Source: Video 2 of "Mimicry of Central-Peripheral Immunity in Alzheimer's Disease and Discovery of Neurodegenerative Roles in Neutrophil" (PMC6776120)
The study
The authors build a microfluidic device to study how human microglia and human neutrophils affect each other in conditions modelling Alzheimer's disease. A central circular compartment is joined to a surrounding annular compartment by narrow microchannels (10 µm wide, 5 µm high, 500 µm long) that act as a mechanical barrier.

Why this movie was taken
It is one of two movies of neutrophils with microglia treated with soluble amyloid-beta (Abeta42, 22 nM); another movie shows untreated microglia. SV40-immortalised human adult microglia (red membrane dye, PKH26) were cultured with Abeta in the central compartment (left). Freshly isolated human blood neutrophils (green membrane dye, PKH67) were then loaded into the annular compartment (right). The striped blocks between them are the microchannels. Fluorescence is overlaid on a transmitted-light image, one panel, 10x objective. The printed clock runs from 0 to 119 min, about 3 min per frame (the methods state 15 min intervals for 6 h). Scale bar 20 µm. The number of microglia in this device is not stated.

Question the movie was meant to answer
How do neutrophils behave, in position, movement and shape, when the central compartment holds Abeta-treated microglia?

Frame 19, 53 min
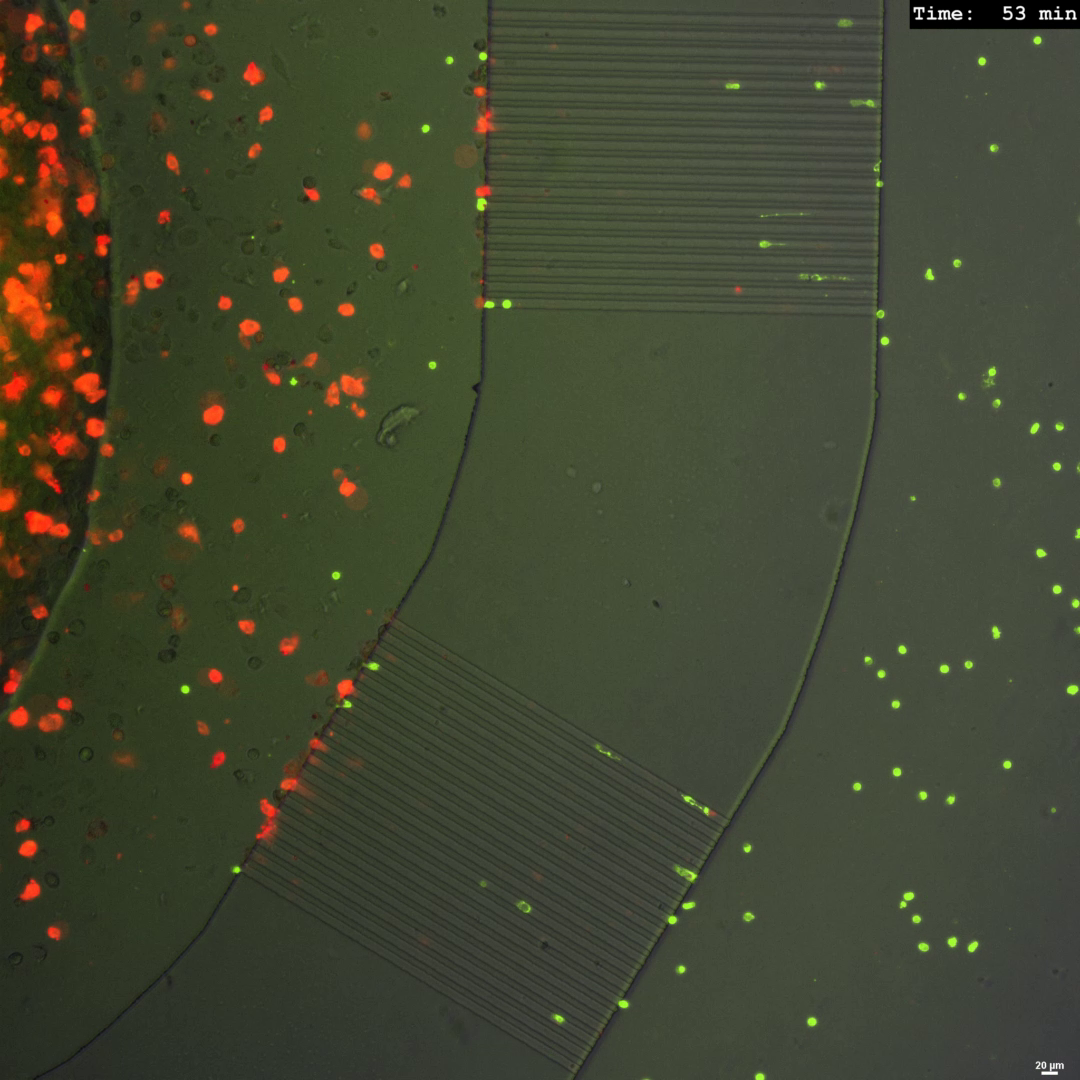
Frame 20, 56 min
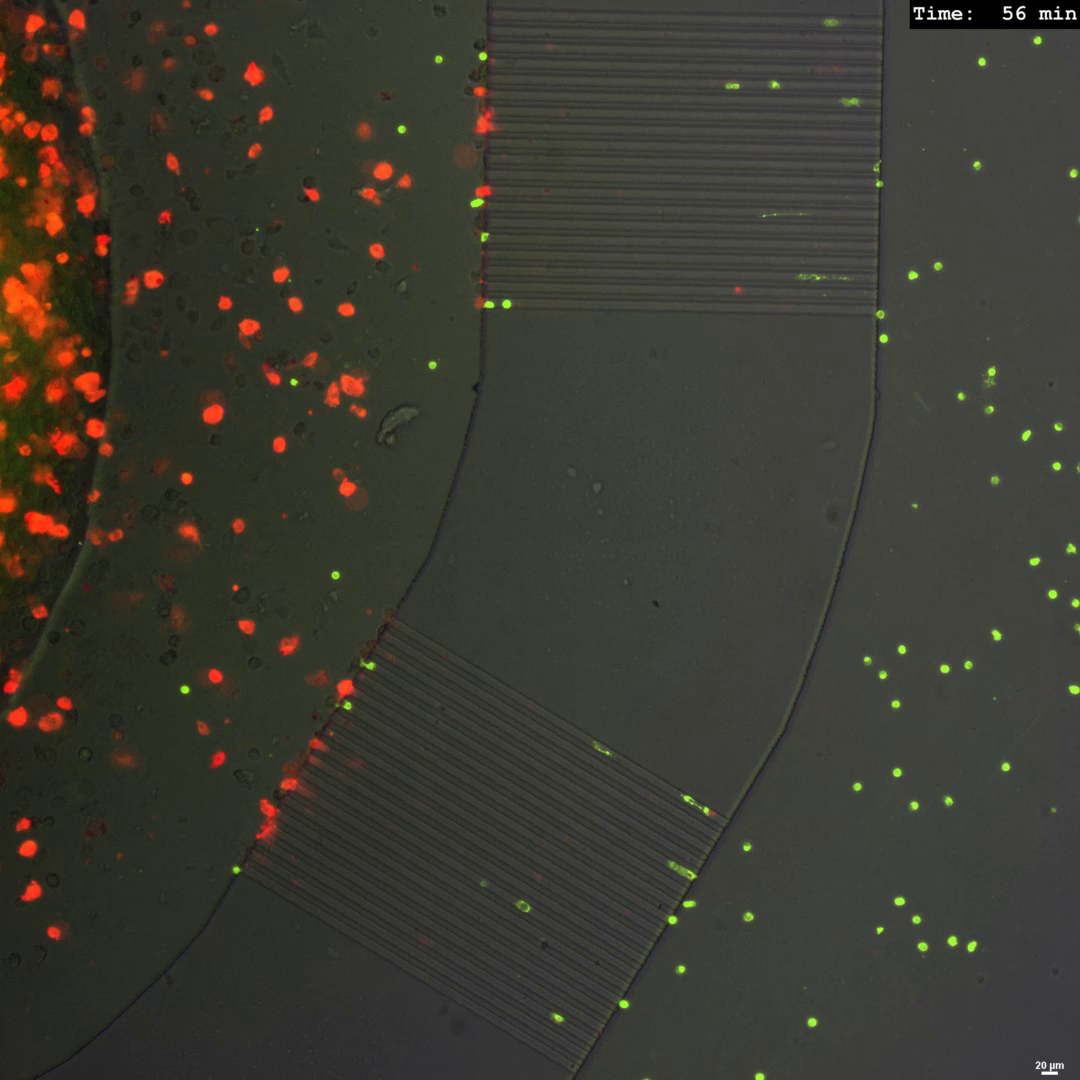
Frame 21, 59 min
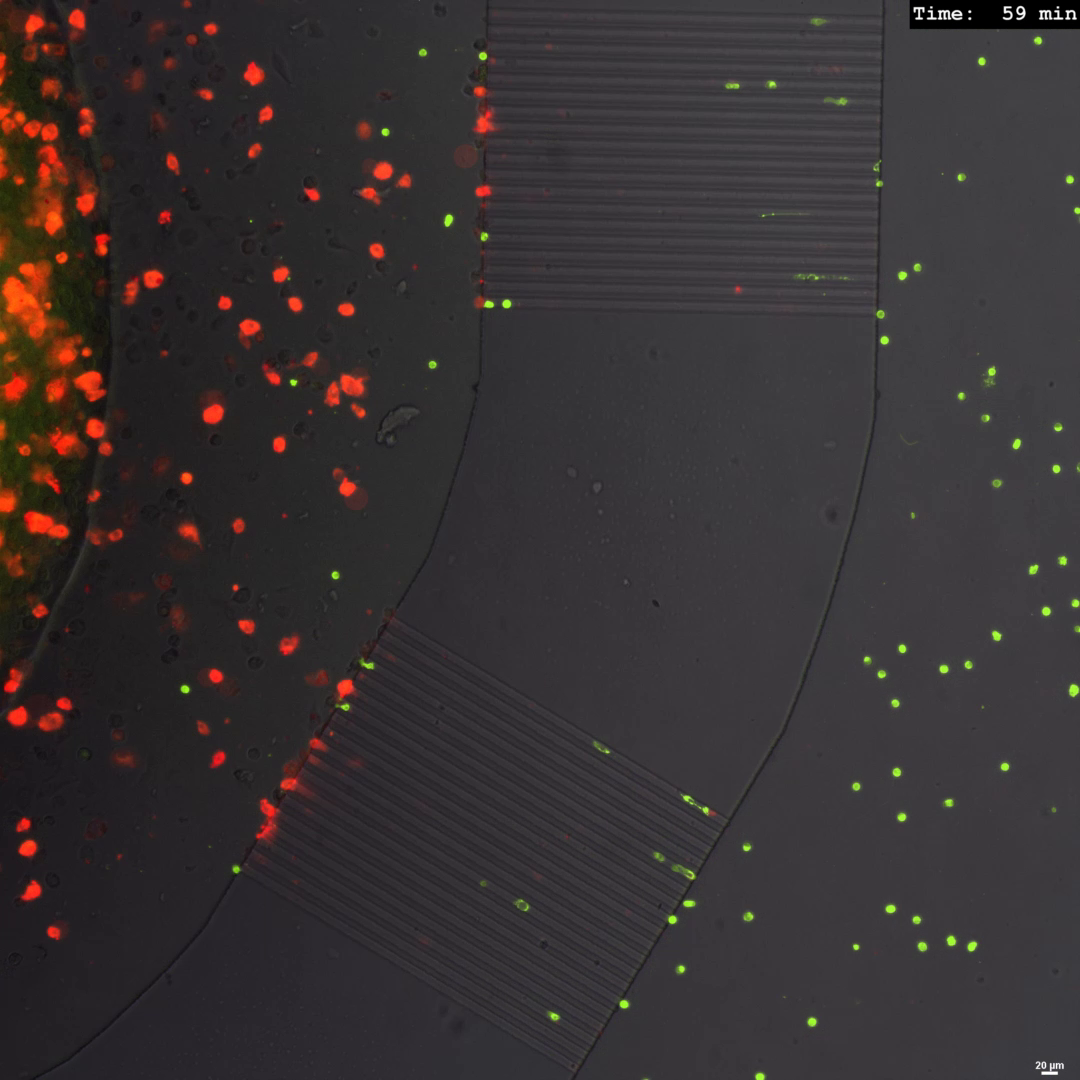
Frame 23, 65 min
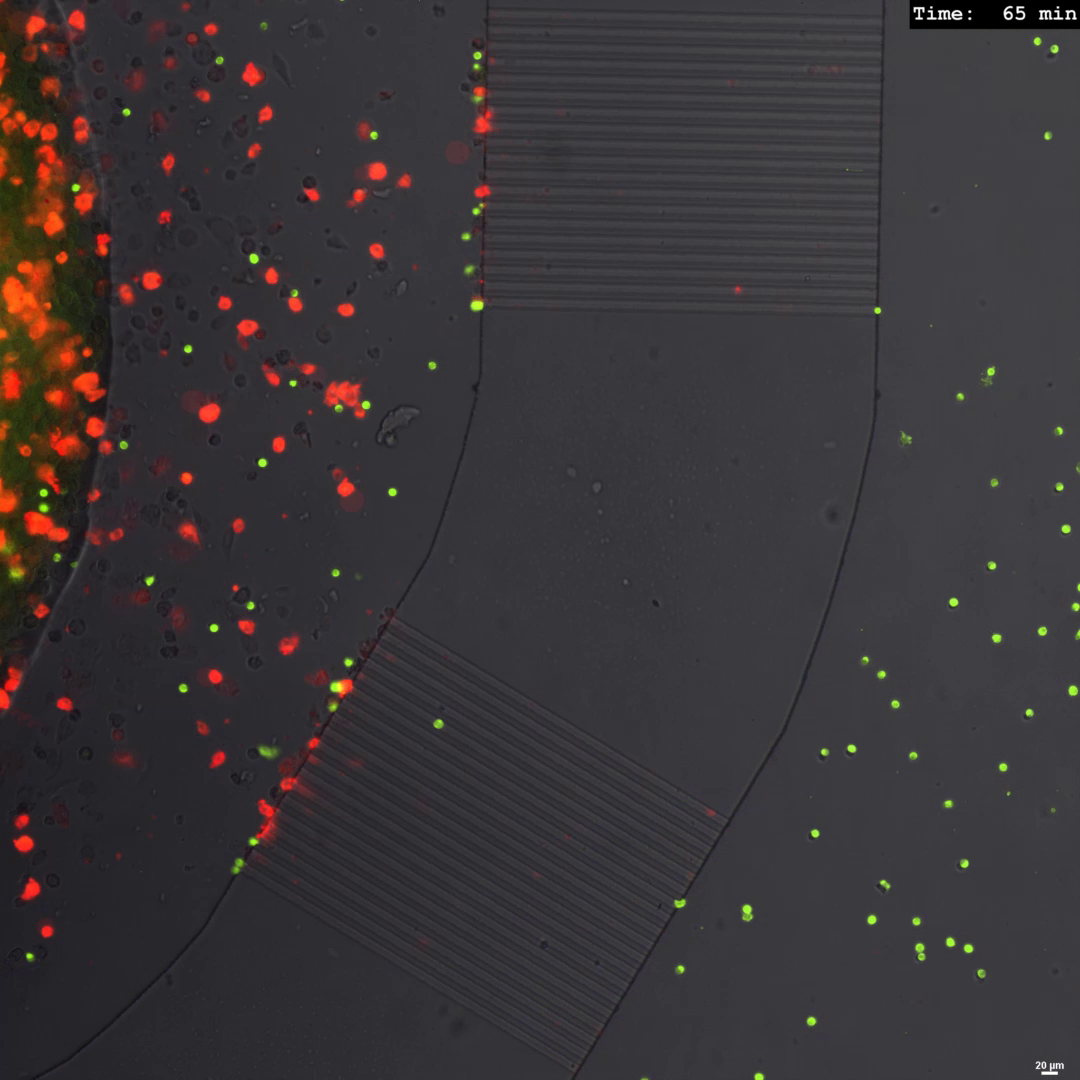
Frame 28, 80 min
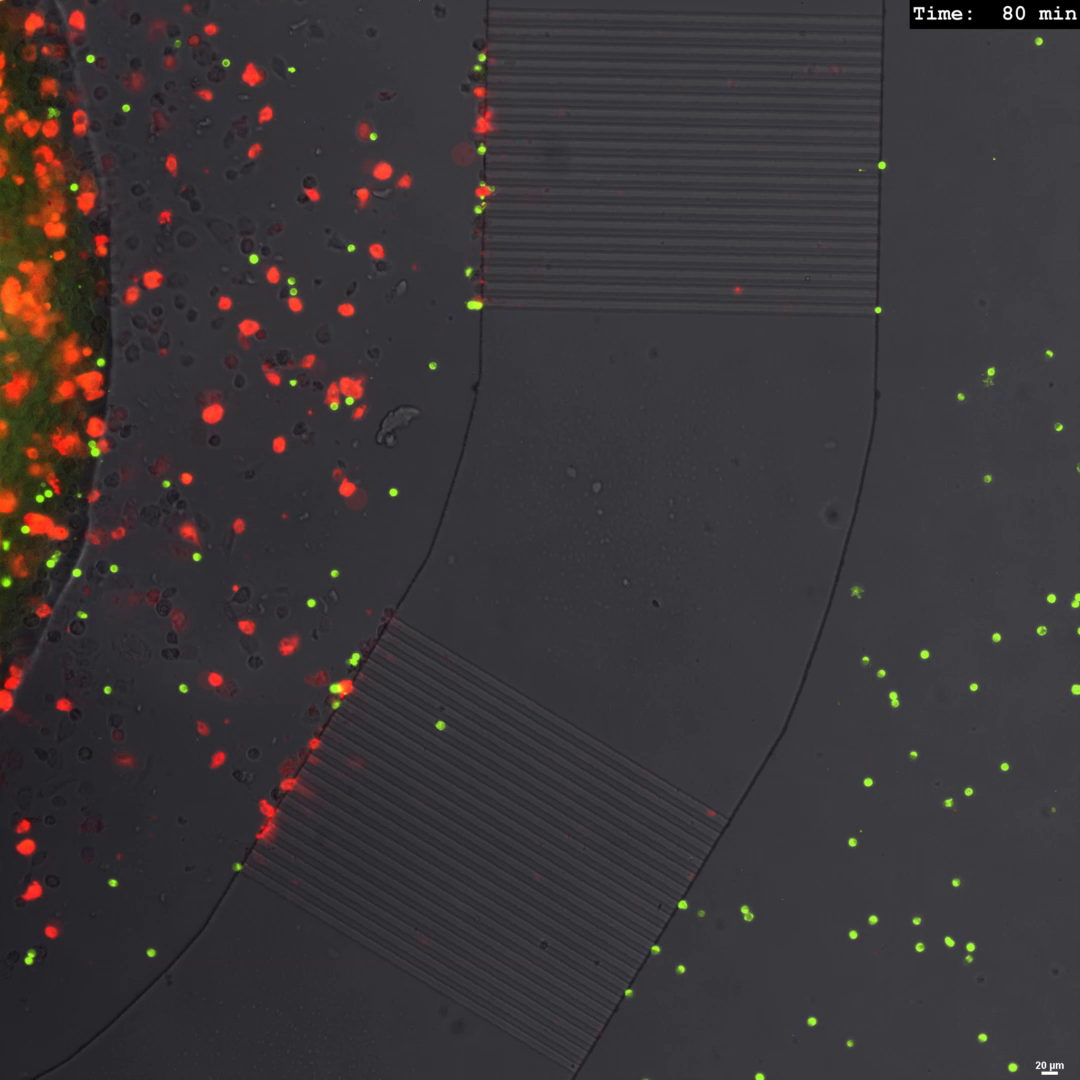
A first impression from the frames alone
Channels empty and the compartment fills with neutrophils within one interval. Seen: at 62 min several PKH67 cells and streaks occupy both blocks. At 65 min the channels are almost empty and many more round PKH67 cells lie at the inner mouths and among the microglia, some hundreds of micrometres inside. Three upper-block cells had already run inward from 59 to 62 min, before most lower-block cells moved. Inference: distance and synchrony exceed crawling, so a pressure pulse or unrecorded time is likely. A final count would then record transport more than attraction to Abeta-treated microglia.

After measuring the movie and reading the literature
A fluid surge likely swept neutrophils through channels
Between two frames three minutes apart, 12 of 14 neutrophils that had sat still in narrow channels left together and 28 appeared in the microglial chamber, while attached microglia were nudged the same way, so in this one movie much of the apparent recruitment looks like fluid carrying cells rather than cells crawling.

No beads, timestamps or handling log exist, so the cause below is inferred.

The movie should show neutrophils crawling from an outer ring, through channels 10 um wide and 5 um high, toward Abeta-treated microglia. For the first hour moving cells in the upper block advance a median of 17 um per interval, nearly always inward, as crawling would give, though a few steps exceed 100 um.

Between 62 and 65 min this changes in one frame. Green objects in channels fall from 23 to 8 and in the centre rise from 13 to 37. Twenty-eight centre objects are new; no earlier interval gave more than 4. At the top of the paper's speed range a cell covers 69 um in 3 min; 27 of 28 would need more, even in the shortest assignment. Some may have come from blocks out of view.

Three results favour transport. Of 14 channel cells that had been still, 12 left together, against 2 losses in 170 earlier cell-intervals. Attached microglia were nudged: 10 of 39 moved, 9 inward, none in the interval before or after. An acellular thread slid inward and vanished. Transmitted light rose in the centre in the same interval, consistent with a changed meniscus but not proof.

Some results go the other way. Twenty-nine microglia and all five still centre neutrophils stayed put, and outer cells show no common drift, although 10 of 29 still ones left their places. Video 1, mirrored, has 6 of 22 microglia moving away from the channels at the same clock time, but few neutrophils: new centre cells 5 against an earlier maximum of 2. Video 3, untreated, kept 17 of 19 channel objects, but has only five frames.

A hidden pause alone fits less well, since microglia changed more here than over the previous 50 min. Focus change or splice does not empty the channels. I put flow at 0.85 and leave its trigger open.

In this field the net gain in the centre is 41 objects from first to last frame, 24 of them in this interval. The paper's index counts position only, so swept cells would count as recruited. Figure 4B, from four devices, rises smoothly; this one movie does not refute it. The paper reports no such event in any figure or supplement viewed. The nearest paper opened, PMC2912851, clamps its ports and reports 18 um/min. Flow in channel assays is a known hazard; what is left is that this published movie contains one. It is an assay artefact, not new biology.

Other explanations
1. Unrecorded time alone, about 0.08. For: Methods say 15 min intervals, clock says 3; both movies change at the same clock time. Against: microglial mask change (0.30 main, 0.37 Video 1) exceeds that of frames 5-22, about 50 min (0.23, 0.18); 19 of 29 outer cells stayed; newcomers still settled over about 10 min. A pause together with handling is not excluded and would still need flow.
2. Synchronous chemotactic burst, about 0.03. For: direction, and a chemoattractant source lies there. Against: microglia and an acellular thread also moved; arrested outer cells left too; hardly any motion afterwards (median 0.6-1 px per frame).
3. Focus or exposure change, about 0.02. For: the light step and a small focus change (1.42 -> 1.51). Against: green brightness flat, 12 of 14 channel cells gone, 5 of 5 centre cells in place.
4. Stage jump or splice, <0.02: shift <=0.2 px, same landmarks.
5. Weak standing inward pressure earlier, as an addition, about 0.3. For: 59 inward against 1 outward steps >5 um, and six to seven steps >100 um per 3 min before the event (lane matching, mislinks possible). Against: chemotaxis also gives an inward bias; median step 17 um is normal crawling.

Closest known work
Nearest opened: PMC2912851 (passages): human neutrophils in 6 x 3 um channels, 18 +/- 5 um/min (range 14-24), no-flow device with ports clamped. Same kind of assay; no surge reported.
PMC6776120 (source, full): same movie, read as recruitment.
PMC7158383 (review, passages): grooves, gels and membranes cut convection; pressure differences push neutrophils to walls. Same general hazard.
PMC11495937 (passages): 24-160 Pa gives 640 um/s in confining channels. Deliberate flow, other cell types.
PMC3118187 (passages): sealing with plugs avoids convection. Same concern.
Left as new: only that this published movie contains such an event, at 62-65 min. Searches matched titles and abstracts only.

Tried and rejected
- Coherent drift of outer neutrophils: none found.
- Green haze fall at 53-59 min: real, earlier, absent in Video 1; not used as trigger.
- Video 1 light step: too small to count.
- Video 3 microglia: 73 movers over four 17 min intervals, 30 inward and 20 of 25 outward in the first; intervals too long to compare with 3 min.
- Clock-patch comparison uninformative. A check failed and was rerun as 38.
- Including the dense central pile: 19 of 22 microglial movers inward, but 2 of 78 moved in the interval before, so the cleaner region is quoted.
- My first report garbled the arrested-cell counts; they are replaced here.

